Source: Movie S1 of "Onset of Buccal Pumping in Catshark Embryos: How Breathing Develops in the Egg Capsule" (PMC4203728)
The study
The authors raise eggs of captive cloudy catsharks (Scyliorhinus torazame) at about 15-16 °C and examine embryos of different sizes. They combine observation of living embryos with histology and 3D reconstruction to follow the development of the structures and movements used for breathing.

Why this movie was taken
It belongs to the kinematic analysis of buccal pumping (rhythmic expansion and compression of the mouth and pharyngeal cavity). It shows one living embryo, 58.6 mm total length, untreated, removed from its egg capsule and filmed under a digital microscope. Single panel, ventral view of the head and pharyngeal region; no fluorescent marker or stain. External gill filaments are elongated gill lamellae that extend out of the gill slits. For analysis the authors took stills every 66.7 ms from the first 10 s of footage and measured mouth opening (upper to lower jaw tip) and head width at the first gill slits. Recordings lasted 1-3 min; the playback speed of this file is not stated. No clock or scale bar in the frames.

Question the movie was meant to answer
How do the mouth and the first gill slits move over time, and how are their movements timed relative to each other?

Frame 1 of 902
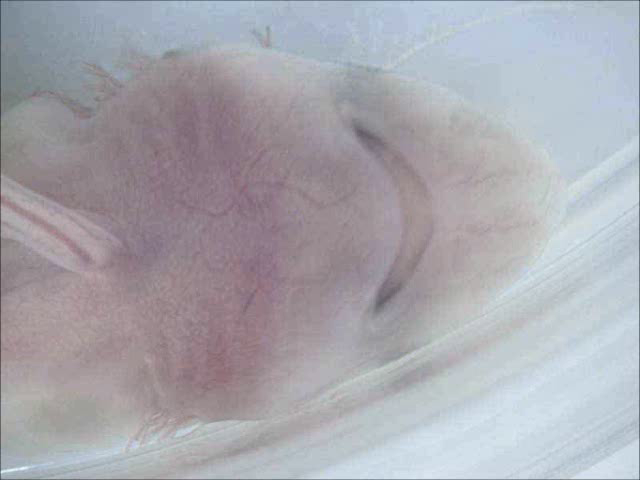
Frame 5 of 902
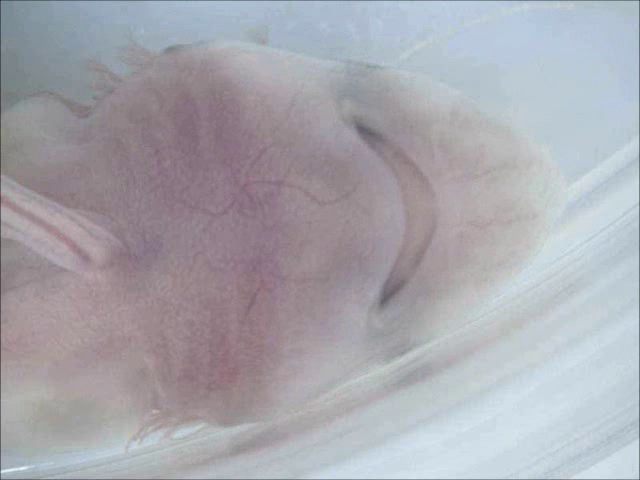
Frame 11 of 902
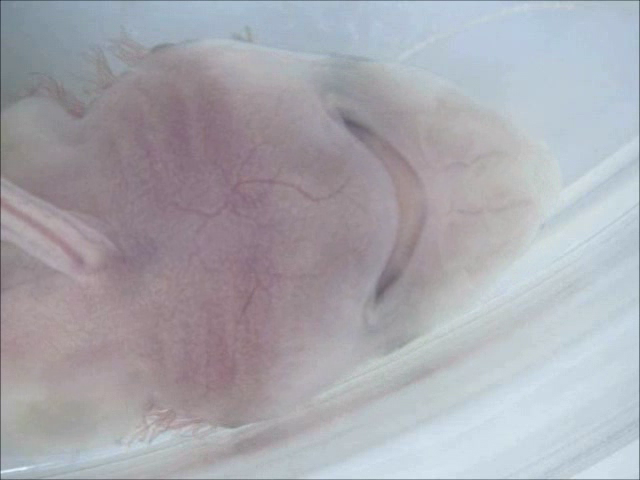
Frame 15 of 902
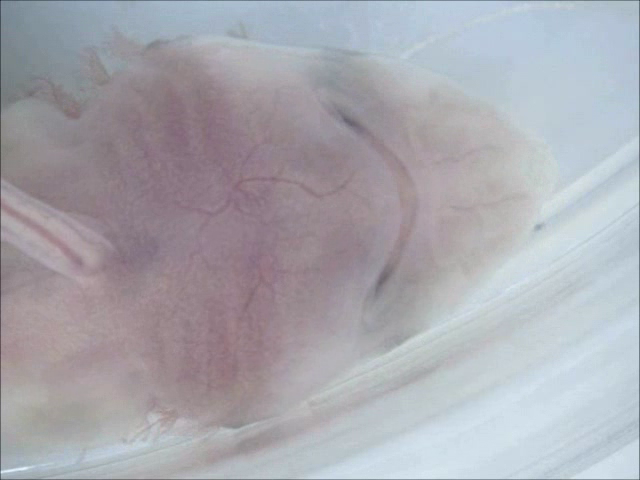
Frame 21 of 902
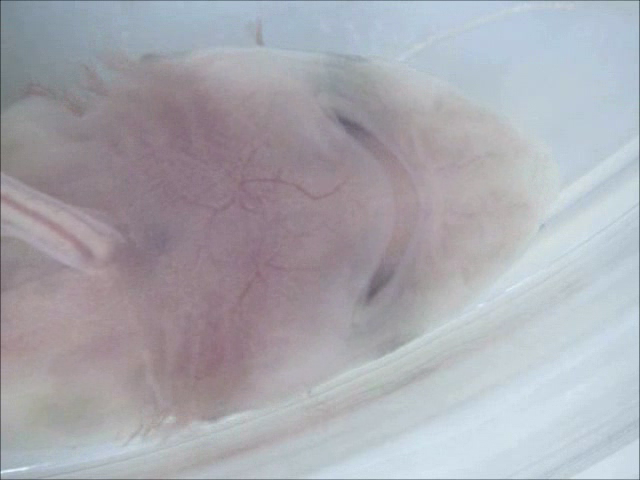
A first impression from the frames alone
Paired foremost filaments slide out and back once per stroke, as if water leaves and enters through the spiracles. Seen: the tuft on the better-exposed side is short when the mouth is wide (frames 5, 26, 52) and long near or just after closure (21, 103, 309, 669, 849). On the other side fine filaments appear briefly at the same phase (103, 335, 669, 772). They peak later than the rear tufts trail. Established: elasmobranch spiracles can take in water, and some embryos bear spiracular filaments. Inference: the spiracle is already an active two-way port, so this embryo breathes through more than mouth and gill slits, and the filaments act as natural flow markers. The background mentions only gill slits as the source of filaments.

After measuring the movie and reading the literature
Spiracular gill filaments flick outward at every breath
In one filmed catshark embryo, the small gill filaments at the opening behind the eye flicked outward on the clearly visible side at each of 43 mouth closures, with matching filaments on the other side in 42, but whether water or tissue movement pushes them was not seen.

What this movie cannot test comes first. It is a ventral view of one embryo: the spiracle itself, the opening behind the eye, is out of sight, no dye was used, and there is no second pumping embryo. Flow through the spiracle is therefore inference.

The movement is real. Embryos of this size still carry external gill filaments, including a small foremost tuft on each side. On the better-exposed side I traced the flank and tuft through the movie. In 43 of 43 strokes the tuft peaked 0-4 frames after the mouth was most closed, and its tip moved outward, by a median of 18 pixels or about half a millimetre, while the flank moved in only 1 pixel. So the filaments are not merely uncovered there. Stroke phase explains 76% of the variation and head sway 17%; the snout swings toward this side as the tuft extends, the wrong direction for drag to push it out. On the other side filament texture peaks at the same phase in 42 of 43 strokes, which argues against roll; there, however, lifting of the head from the dish wall may reveal the filaments.

The tuft is spiracular: the source paper labels it so in Figure 2 and says these filaments develop last. The first reader could not know this from the background. In the younger, non-pumping embryo of Movie S2 the tuft stays outside and swings with the head, but only 87 of 150 frames could be used, so the control is weak.

The cause is open. The flick comes at mouth closure, when the first gill slits open, so an outward pressure pulse through an open spiracle is plausible. Tilting of the spiracular wall by jaw or hyoid movement would look the same: a cartilage lies in that wall, and hyomandibular flexion distorts the nearby spiracular organ. One particle drifting past moved slightly inward as the tuft went out (r=-0.68, about three strokes). That counts against outflow if it was at the same depth, which is unknown. Inflow during mouth opening has no direct support: short filaments could be folded, tilted or withdrawn.

The paper reports neither the motion nor spiracular flow; it has water entering at the mouth and leaving by the gill slits. The nearest other paper I opened describes the spiracle as an intake. Ten searches of open papers found no cyclic spiracular filament movement. I judge the observation confirmed, the spiracular identity well supported, exhalant flow slightly below even odds, and two-way flow unproven. Side-view filming with dye would decide it.

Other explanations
(1) Mechanical erection: hyomandibula, palatoquadrate and spiracular cartilage move each stroke and tilt the filament bases; tilting looks like lengthening in projection. For: spiracular cartilage lies in the anterior spiracle wall and hyomandibular flexion distorts the nearby spiracular organ. Against: nothing in this view. About 0.4.
(2) Uncovering by the inward-moving flank. Against, upper side: tip 18 px out, flank 1 px in. For: cycle correlation 0.36; on the lower side the filaments appear as the head is lifted from the dish wall, and there uncovering is not excluded. Under 0.05 as sole cause on the upper side.
(3) Drag from head yaw. For: the snout sways at the same period. Against: between trough and peak the snout moves toward the upper, tuft-bearing side (median 14.5 px), so drag should bend that tip inward; sway explains 17% of variance versus 76% for phase. About 0.05.
(4) Head roll: would extend one side and hide the other; both appear together. Under 0.05.
(5) First-gill-slit filaments: separate tuft, well forward of the slit, labelled spiracular in Fig. 2D. Under 0.03.
(6) Blur or segmentation artefact: visible by eye in consecutive frames. Under 0.02.

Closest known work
Nearest: PMC4203728 (source, opened): same embryo, filaments named, motion not reported. Next: PMC9340550 (opened, passages): the spiracle houses the pseudobranch on a spiracular cartilage and permits water INTAKE (citing Hughes 1960, which I did not open); no cyclic filament movement in the passages read. PMC12516317 (opened, passages): hyomandibular flexion distorts the spiracular organ; supports the mechanical rival. PMC11291541 (opened, passages): same species, external gills and pumping onset, no spiracular motion in the passages. PMC4732404 (opened, passages): skate embryos, external filaments and tail beating. PMC13240850 (opened; no match for the spiracle). PMC8210470 (abstract only): pharyngeal respiration in S. canicula embryos. Left as new: the phase-locked outward movement of spiracular filaments, in one embryo.

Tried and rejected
Flank uncovering, head yaw, head roll and first-gill-slit origin were rejected as main causes on the upper side; uncovering is not rejected on the lower side. A drifting particle used as flow tracer showed no outward jet and a slight inward motion, over about three strokes at unknown depth: against outflow if anything, but inconclusive. A red-minus-blue mask failed because chroma blocks are coarse. Movie S2 segmentation often took other spots, so 63 of 150 frames were dropped. Circular-shift significance is weak between two regular trains. Ten searches of open papers cannot exclude older or non-open work on spiracular flow.

